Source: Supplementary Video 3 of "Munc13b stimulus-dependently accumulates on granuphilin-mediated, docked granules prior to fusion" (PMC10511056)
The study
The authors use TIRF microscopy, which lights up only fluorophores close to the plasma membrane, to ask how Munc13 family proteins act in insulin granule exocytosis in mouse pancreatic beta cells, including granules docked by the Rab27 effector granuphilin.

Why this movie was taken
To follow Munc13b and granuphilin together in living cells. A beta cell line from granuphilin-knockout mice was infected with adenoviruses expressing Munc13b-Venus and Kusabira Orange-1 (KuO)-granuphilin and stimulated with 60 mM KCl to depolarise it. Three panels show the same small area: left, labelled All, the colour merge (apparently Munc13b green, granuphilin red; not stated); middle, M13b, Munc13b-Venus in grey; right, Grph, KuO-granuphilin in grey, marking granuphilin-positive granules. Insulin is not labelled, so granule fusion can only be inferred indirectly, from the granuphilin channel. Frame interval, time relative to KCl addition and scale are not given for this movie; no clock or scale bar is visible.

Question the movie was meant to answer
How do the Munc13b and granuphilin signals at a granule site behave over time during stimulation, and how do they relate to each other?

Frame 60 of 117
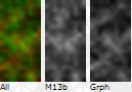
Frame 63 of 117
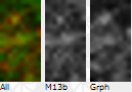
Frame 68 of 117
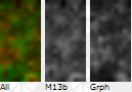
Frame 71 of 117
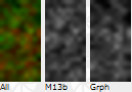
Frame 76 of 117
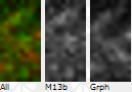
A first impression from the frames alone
Granuphilin is lost as a spot but stays as a long-lived haze, outlasting Munc13b. Seen: the compact granuphilin spot gives way to a faint streak at frame 60 and a broad band by frame 63. The surroundings stay brighter through the 70s and subside by about frame 100, while Munc13b disperses within several frames. The notes report that total granuphilin in the patch rose slightly rather than fell. Inference: granuphilin may enter the plasma membrane with Rab27a after fusion. Such slow clearance is unexpected for freely diffusing protein and may mean confinement or rebinding to syntaxin. The rise in the total also leaves room for another source, such as other granules entering the field, or removal of an interpolation undershoot around the bright spot.

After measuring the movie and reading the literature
Granuphilin spreads around a vanished granule
In the single event filmed, the docking protein granuphilin turns within about half a second from a sharp granule spot into a faint surrounding haze, as the authors' stated sideways diffusion predicts; that the haze stays there for seconds and outlasts its partner Munc13b is not established.

Two parts of the finding do not hold up: that the haze stays round the vacated site, and that it clearly outlasts Munc13b. After frame 65 granuphilin has gained as much at the bottom of the field (+12.6 and +13.1) as round the site (+11.0), and less at the top. That was the first reader's own refuting test. And this is one event; neither other movie carries granuphilin.

What holds is the moment of change. Granuphilin tethers insulin granules to the plasma membrane. As one bright granuphilin- and Munc13b-positive granule vanishes at about frames 57-61, its contrast falls from about 119 to about 9 while granuphilin rises around it in 8 of 8 sectors. The ring step at frame 59 is 13.8, the film's largest, against about 4 at four other positions. Inner rings appear to rise first, but only with P=0.84. The same measure catches the insulin puff in both other movies.

Munc13b spreads too, more weakly (+7.8). At the centre granuphilin leaves first: 25% of its excess remains at frames 61-64 against 38%. Only over the whole 0.76 µm disc is granuphilin retained longer, 98% against 52% at frames 71-80, shrinking to 76% against 50% after far-field subtraction and to nothing in the outer ring. In the authors' Fig. 6B both tails end together at 2.5-3 s.

The likeliest reading of the early step is fusion followed by lateral spread. The authors say so: granuphilin drops "due to lateral diffusion along the plasma membrane", and Figs 5B and 6B plot the tail. Their 2016 study of 147 events already reported incomplete loss. One technical rival remains: if the movie was deconvolved, as in 2016, a lost dark halo could supply up to about 9 of the 13.8 levels. It should be permanent, however, and both channels return to or below their starting level.

For the late haze, a wider rise and passing patches are likelier than retention. The far field was already climbing before the event, peaks continue within the haze, and free diffusion fits want about twice the spot's material. Slow unbinding is plausible in chemistry but untested.

Conclusion: an early spread, seen once and already explained in the source paper; lasting retention and outliving Munc13b are unproven. Averaging raw radial profiles over the authors' 25 events, with distant control sites, would decide.

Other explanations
(1) Wider granuphilin rise or other granules entering: about 0.55 as main source of the late haze. For: late gain equal at bottom sites; far field rose from 36 to 45 just before, top steps at frames 50-54; peaks above 85 within 20 px, 1.4 per frame at 61-80 and 1.15 at 81-100; lopsided map; free-amplitude fit wants about 2x the spot's material. Against, for the early step: other sites step only about 4.
(2) Loss of a dark halo made by deconvolution: about 0.2 as a substantial contributor. The lab's 2016 movies were deconvolved; whether this one was is unknown. Plain cubic enlargement gave no undershoot, but simulated no-neighbour deconvolution gives 2-7% of peak in these rings, i.e. up to about 9 of the 13.8 levels. Against: the rise should be permanent, yet granuphilin ends at 36.9 against 44.9 before, and Munc13b's ring is back to +0.8 by 65-80. A late regional fall could mask it in granuphilin.
(3) Undocking, defocus or retreat instead of fusion: about 0.1; a surrounding rise is not readily expected.
(4) Confinement or syntaxin/PIP2 rebinding as main cause of the late haze: about 0.25, no direct test possible.

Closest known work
Nearest opened: PMC4817151 (Mizuno 2016, text read; figures not viewed). Same cells and probe, 147 fusion events: granuphilin falls 11.0% at time zero, 45.1% at "0.5 min", 53.6% at "1 min" (units as printed). Same: incomplete loss at fusion. Differs: no surrounding haze, no Munc13b.
PMC10511056 (source, opened): names lateral diffusion, plots tails. Left as new: only the direct picture of the surrounding rise in one event.
PMC7857503 (opened): slow membrane release of granuphilin C2A in liposomes; no fusion imaging.
PMC13452794 (opened): Munc18 lost rapidly from the release site at fusion, like syntaxin.
PMC10511049 (opened): little exchange of granuphilin between granule and cytosol. PMC9988257 (opened): 103 ms frames. PMC8233335 (opened): fixed nanoscale maps; cites Trexler 2016, not found by search and unread.

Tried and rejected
Exponential decay fits: granuphilin time constants 15-150 s, unconstrained. Single-source diffusion as full account: late centre missed. Outward order as a firm result: downgraded, P=0.84. Late haze as site-specific: not supported, bottom sites gain as much. Undershoot as negligible: withdrawn after simulating deconvolution. Global rise as sole cause of the early step: rejected. Granuphilin lasting longer at the centre at frames 61-70: rejected. Repeated frames, saturation: excluded. Not possible here: raw data, insulin co-label, Rab27a, other granuphilin events.

